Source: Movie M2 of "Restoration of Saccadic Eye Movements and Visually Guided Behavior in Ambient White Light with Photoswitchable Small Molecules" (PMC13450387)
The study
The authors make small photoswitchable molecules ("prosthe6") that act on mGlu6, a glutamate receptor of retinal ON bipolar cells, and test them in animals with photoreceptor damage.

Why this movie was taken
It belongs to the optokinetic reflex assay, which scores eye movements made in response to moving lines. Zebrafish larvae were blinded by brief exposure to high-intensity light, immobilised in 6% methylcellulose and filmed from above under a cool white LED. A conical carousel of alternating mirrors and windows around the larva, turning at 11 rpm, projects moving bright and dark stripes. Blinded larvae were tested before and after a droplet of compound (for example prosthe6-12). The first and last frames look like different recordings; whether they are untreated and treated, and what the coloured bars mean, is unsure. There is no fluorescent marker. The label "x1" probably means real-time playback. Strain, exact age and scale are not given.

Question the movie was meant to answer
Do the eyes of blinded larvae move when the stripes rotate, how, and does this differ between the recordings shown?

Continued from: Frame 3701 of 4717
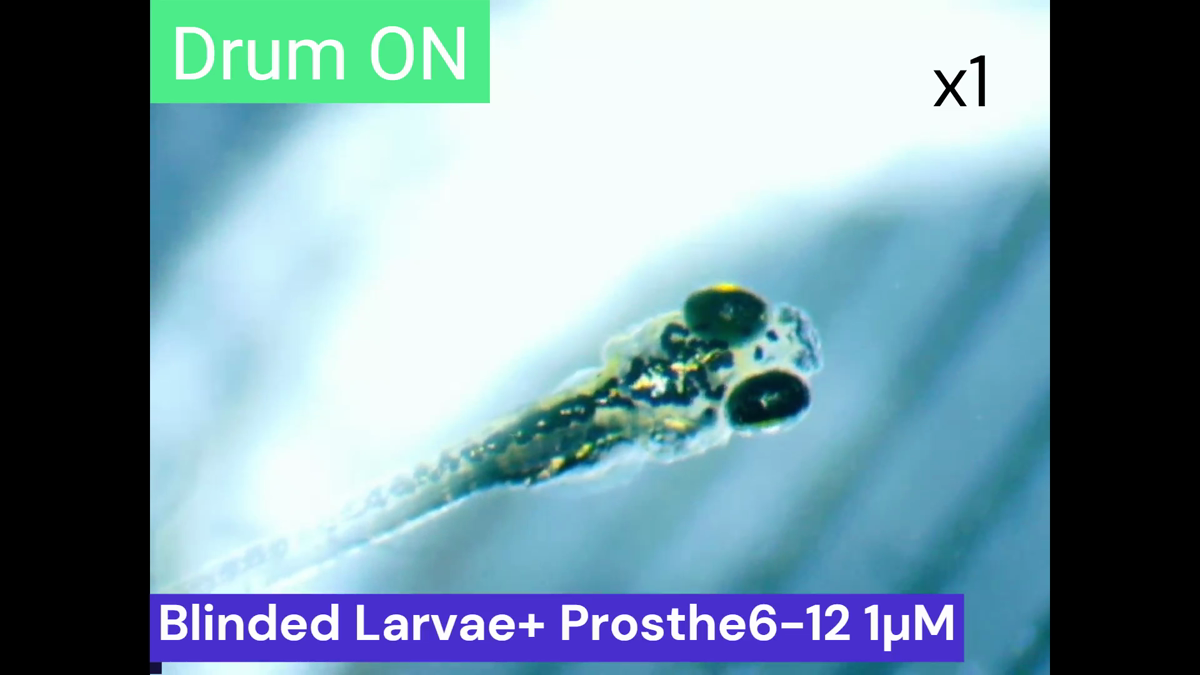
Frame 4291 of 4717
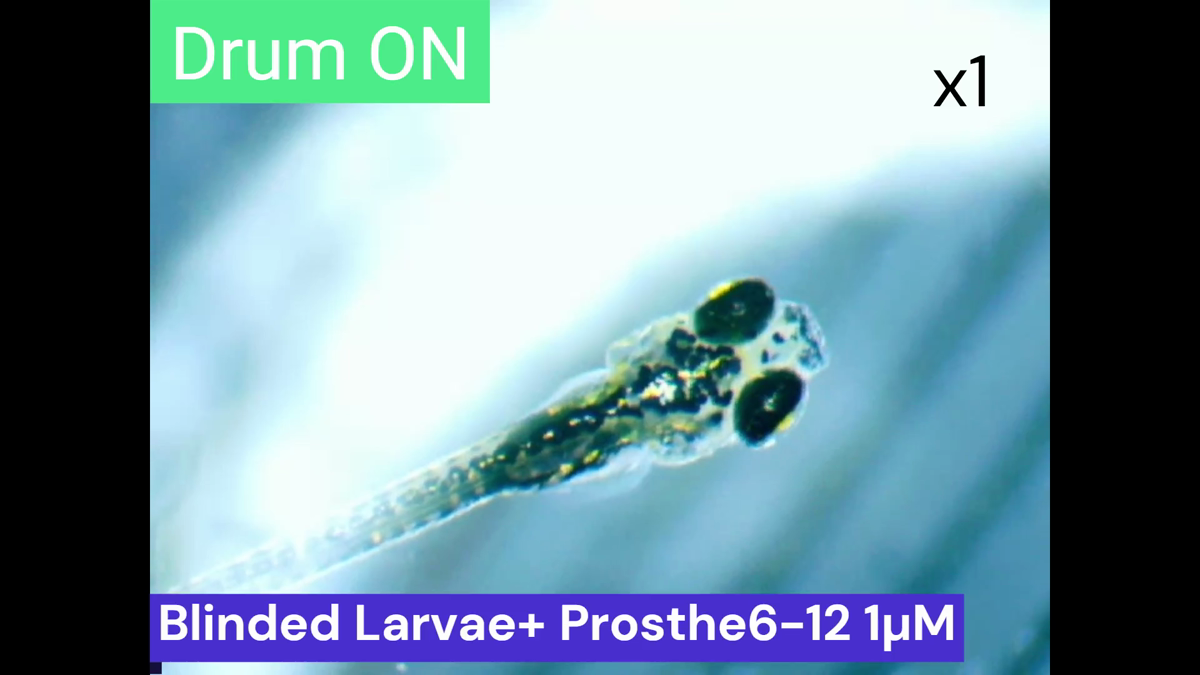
The treated larva's eyes follow a sustained sawtooth while the drum is on: they slide to its right and are brought back by fast leftward turns, over and over. Of eleven fast turns in this interval nine go left, and several of these are small resets of about 10° that return the eyes to nearly the same leftward angle. Only two large turns go right, and each is undone by a leftward turn some 30 frames later. The head barely turns, so the eye muscles drive this.

Between resets gaze slides right by about 7–12° in 50–80 frames. That is roughly three times faster than the slide before treatment, and at least as fast as the slow phase of the non-blinded companion larva. Spontaneous saccades in other larvae mostly alternate, with about a quarter following another in the same direction (PMC8260785); before treatment this larva alternated strictly with the drum on. The switch to repeated leftward turns is hard to explain by a higher saccade rate alone, and fits stripe following with resets. It suggests that Prosthe6-12 lets stripe light modulate mGlu6 in ON bipolar cells. A leakier integrator pulling gaze right, or a changed state after handling, remains possible.

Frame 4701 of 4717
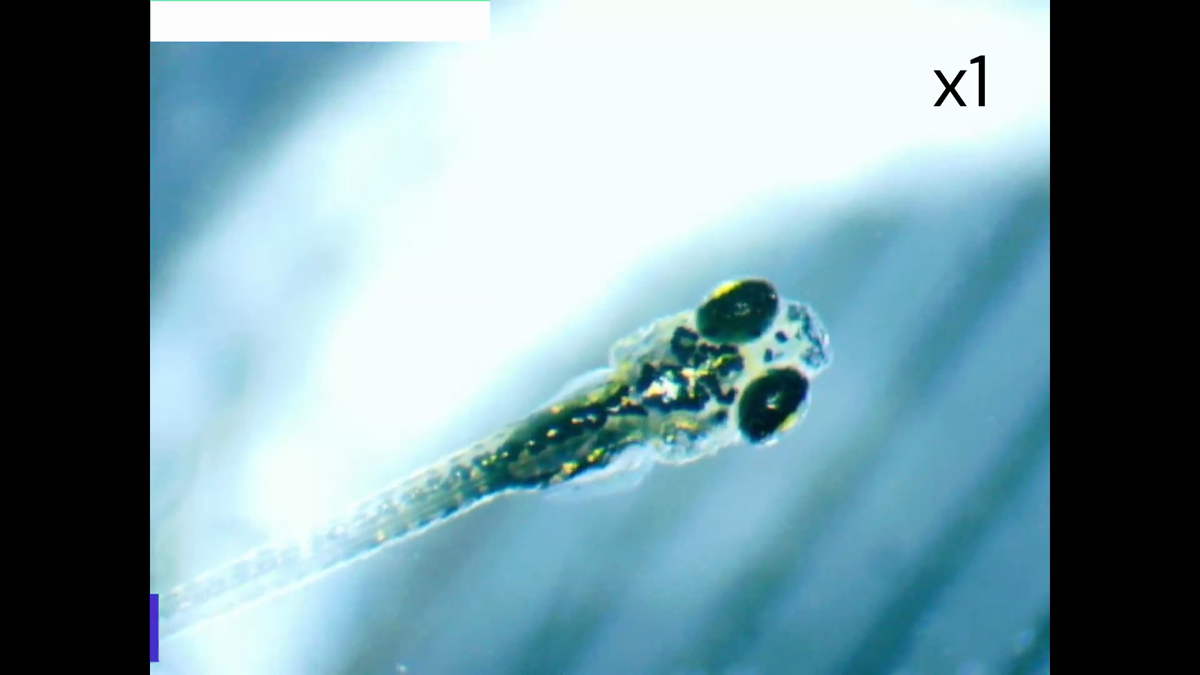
The treated larva keeps up its sawtooth to the end of the test: both eyes slide slowly to its right and flick back to its left. Five of seven fast turns go left. The small extra leftward steps, of about 9–18°, are the fast phase, each undoing a rightward slide of 7–13°; the slow phase is rightward. Two large rightward turns of about 25° interrupt the rhythm and are reversed within about 30 frames. The head stays still, so the eye muscles produce it.

The slow phase has the same direction as in the non-blinded companion larva, and its speed, around 14–18° per 100 frames, is well above the 4–5° slide seen before treatment. Even in the brief pauses on the right the eyes drift further right by a degree or more, although untreated rightward gaze was nearly steady. An integrator leaking toward the right could give part of this, but the repeated one-way resets make restored following the better explanation. Prosthe6-12 may then be letting stripe light modulate mGlu6 in ON bipolar cells.

Handling, arousal and a possible error in the labelled speed remain confounds. The labels are clearing, so the test probably ends here; reversing the drum would show whether the slow phase reverses with it.

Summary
In a sighted retina, light lowers photoreceptor glutamate, so mGlu6 on ON bipolar cells lets TRPM1 channels open. Motion signals then reach the pretectum and eye muscles, producing slow following with fast resets. Here photoreceptors were damaged, and Prosthe6-12 is meant to make mGlu6 itself respond to light.

Untreated with the drum off (frames 11 to about 830), the larva turned both eyes together, left and right, and held them, probably through its spontaneous hindbrain saccade circuit. With the drum on (about 841–2385), it went on alternating; held gaze only leaked slowly rightward, as before. Compound was probably added near frames 2657–2705, in a ×4 passage. The larva was then turned, moved, swam off with a strong tail bend (about 2937) and was repositioned by 3401. In the treated drum-on test (about 3409–4701), both eyes slid right and were repeatedly reset left. Real times are uncertain because no frame rate is given.

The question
The eyes move in every condition, so movement alone is not tracking; the pattern differs. Untreated with the drum on, nine fast turns alternated direction, and leftward gaze relaxed rightward at 4–5° per 100 frames, as with the drum off. Treated, 17 of 22 fast turns went left, with rightward slow phases mostly of 10–18° per 100 frames. A non-blinded larva in the companion movie shows the same form: rightward slow phases of 9–13° per 100 frames and leftward resets. The treated larva's eyes therefore probably follow the stripes. One larva, handling, a possible change in integrator leak, the unseen drum direction and reliance on the ×1 label keep this short of proof.

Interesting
First, leftward gaze decays in the untreated larva from about 6 to 4° per 100 frames within each hold, as a leaky integrator should, whereas the sighted larva sweeps at constant speed. Treated slow phases slow only a little, so both may contribute. I am moderately sure; reversing the drum, or stopping it after treatment, would separate them.

Second, the treated larva already turned its eyes often with the drum off (about 2841–2929), alternating right and left. Turn rate may therefore reflect arousal or a drug effect outside the visual pathway, and slow-phase direction is the better score. Confidence is moderate, since this stretch is short and sped up; vehicle controls and an mGlu6 antagonist would test it.

Third, large rightward turns interrupt the treated sawtooth (3665–4561) and are absent in the sighted larva's recording. Spontaneous saccades may be competing with weak or partial following. I am unsure; a dose series should reduce them if tracking strengthens.

